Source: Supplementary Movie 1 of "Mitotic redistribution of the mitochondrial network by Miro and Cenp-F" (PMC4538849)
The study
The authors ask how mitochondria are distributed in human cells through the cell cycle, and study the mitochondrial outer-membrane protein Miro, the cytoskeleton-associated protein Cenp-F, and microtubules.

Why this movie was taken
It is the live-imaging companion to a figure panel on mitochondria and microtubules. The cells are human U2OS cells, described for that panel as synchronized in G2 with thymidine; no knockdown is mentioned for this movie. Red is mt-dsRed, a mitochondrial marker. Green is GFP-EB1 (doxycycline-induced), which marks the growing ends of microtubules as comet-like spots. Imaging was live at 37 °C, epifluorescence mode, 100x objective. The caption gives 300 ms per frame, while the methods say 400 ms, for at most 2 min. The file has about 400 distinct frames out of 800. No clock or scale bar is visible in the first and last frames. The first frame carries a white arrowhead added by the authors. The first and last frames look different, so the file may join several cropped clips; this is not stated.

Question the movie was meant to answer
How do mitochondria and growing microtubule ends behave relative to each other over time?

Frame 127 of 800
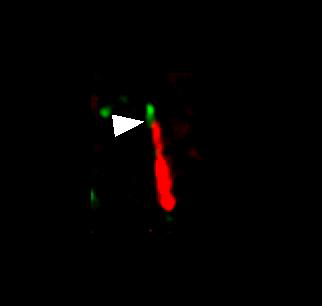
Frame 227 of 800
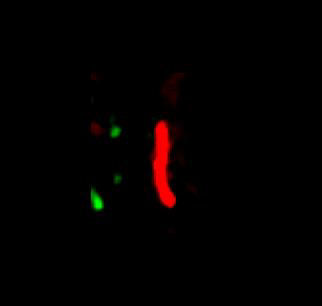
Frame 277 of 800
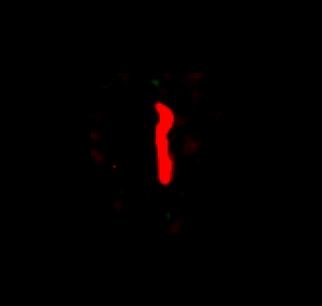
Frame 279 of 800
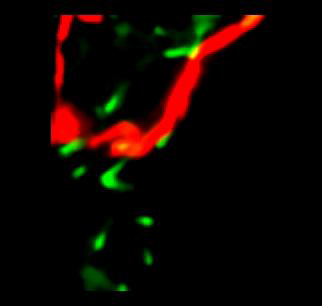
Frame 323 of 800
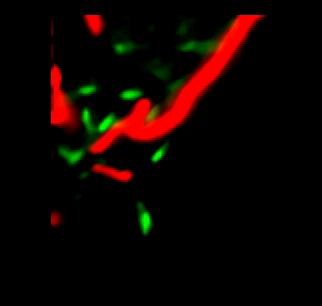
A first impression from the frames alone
One mitochondrion is repeatedly pulled out and slides back to about the same place before a longer excursion holds. Seen: several EB1 episodes at the same end each bring an advance that is lost when EB1 dims; a later, longer episode carries the organelle farther and it stops without sliding fully back. Both ends usually move together. Inference: return to one position suggests an elastic tether at the rear or a steady opposing force such as dynein, and the last excursion may have outlasted or broken it. Because this is the same organelle, size and drag cannot explain the different outcomes. A shrinking microtubule that stays attached could also drive the returns.

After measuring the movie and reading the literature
Mitochondrion advances with microtubule tips, then falls back
One mitochondrion moves forward five times with a growing microtubule end at its tip and clearly falls back after four of these moves, as the paper's own annotated kymograph already shows; what brings it back cannot be told from this movie.

What cannot be tested comes first: the microtubule lattice, dynein and any tether are unlabelled and unperturbed, so the cause of the returns stays open. The test that could be run on the link between EB1 loss and return came out against it. After 12 losses of EB1 from the front end, a return of 5 pixels or more followed in 3, no more than shifted controls (p=0.37), and the first return runs with EB1 still at the tip in 6 of 6 frames.

What is seen concerns one mitochondrion in one clip, frames 95-277. It advances five times, each time with EB1 at the front for at least part of the move, and falls back clearly after four. Forward speed goes with front EB1 in 12 of 12 analysis settings. An EB1 spot below the rear stays put while the organelle moves, which argues against drift for frames 103-145 only.

The first reading needs four corrections. Only the front end returns to one place, in 4 of 5 low points; rear and centroid creep forward. The third return is mostly shortening. The last excursion is a run of short EB1 pulses, not one long one. And advances are not lost simply because EB1 dims: 2 of 4 returns begin after it has fallen.

No mechanism stands out. A shrinking end that stays attached (about 25%) is known to pull membrane in vitro, but EB1 does not mark shrinking ends. Elastic recoil (about 25%) fits return 2 but not returns 1 and 4, and simulation shows six points decide little. A steady dynein pull is unlikely because the organelle is nearly still when EB1 is absent; an intermittent motor remains possible. Growth at the rear (about 10%) has rear-EB1 in two returns, but also in two advances, and hardly in the other two returns.

Elsewhere in the file, 2 of 2 trackable free ends, of 3 tried, also advance with EB1 and move back. In one the comet leaves the tip and grows on, and the organelle slides back later. In the main clip the same kind of release gives almost no slide. These clips were picked by the authors, so they give no frequency.

The finding is in the paper. Fig. 4d upper is this clip, annotated with rescues, pauses and catastrophes; its lower panel and Supplementary Fig. 5 show other cases. The text attributes pauses and catastrophes to mitochondrial drag and, in what I read, leaves the returns undiscussed. What I add is measurement of one example and a negative result, so interest is low.

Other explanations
(1) Elastic tether or recoil of the stretched organelle/surroundings, about 25%. For: front low points cluster (4 of 5); return 2 fits an exponential (AICc 13.8 v 18.4); late slide back after comet release in clip 345-387; return 3 is shortening. Against: returns 1 and 4 fit a line better (4.5 v 14.2; 7.7 v 14.4); return 3 has too few points. Simulated power: a true exponential (14 px, 1 px noise) is called in 84% with 7 points but 51% with 6, false checks-4%; so return 1 says little and return 4, only 8 px, has less power than simulated. Rear rest point moves 223 to 211; little recoil after the last advance; in clip 345-387 the slide starts about 5 decoded frames after EB1 leaves, not at once.
(2) Dynein or other opposing motor, about 20%. Against a steady pull: no-EB1 frames have near-zero net movement, and 189-229 stays within 3 px, though EB1 touches the front at 211 and 223-225. An intermittent motor fits the delayed slide. Untested.
(3) Microtubule growth at the rear pulling back, about 10%. For: rear-only frames average -0.9 to -3.1 px/step; rear EB1 on in 5/6 and 4/7 frames of returns 1 and 2. Against: 0/4 and 1/7 in returns 3 and 4, and 5/9 and 3/9 in the first two ADVANCES; rear-only frames number 4-9; the spot is nearly stationary and correlation peaks at EB1 0-2 frames later than movement.
(4) Drift, below 5% for 103-145, untested after.
The remainder is mixed or unknown.

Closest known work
Nearest: PMC4538849 (source, opened): the same organelle plotted and annotated. Left over: only the numbers for the returns and the finding that EB1 loss does not predict them in this one organelle.
PMC7090928 (opened, keyword passages): membranes on growing microtubule ends deform and retract because the microtubule depolymerizes or the membrane detaches; same sequence, but vesicles in vitro.
PMC6428352 (opened): says, citing earlier work, that Cenp-F's microtubule-binding domains carry cargo with growing and shrinking ends in vitro. The cited PMC5576903 could not be opened.
PMC6013701 (opened): rod-like mitochondria shorten in retrograde motor runs; no EB1.
PMC4457142 (opened): fission yeast mitochondria and dynamic microtubules, motor-independent; different organism.
PMC10008531 (opened): cytoskeleton and mitochondrial shape fluctuations; no plus-end-coupled returns in passages read.

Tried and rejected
My first version said returns 2 and 3 follow loss of front EB1; the event table shows 2 and 4 do, 3 does not clearly, 1 does not. My earlier 45% for shrinking/released ends was cut accordingly. Rear EB1 as cause looked strong in state averages but failed on event counts, timing and the stationary spot. Return-shape fits are underpowered. First tracking broke at 105-109 at a dim waist, fixed in a check. Faint red landmark was noise. Tracking of 763-799 failed, and early points of 345-387 (345-349) and frame 649 (a new clip) were discarded. White arrowheads were masked, which can hide EB1. Saturated, contrast-stretched display: intensities and widths not interpreted. EB1 on/off uses one threshold (80) in a check.

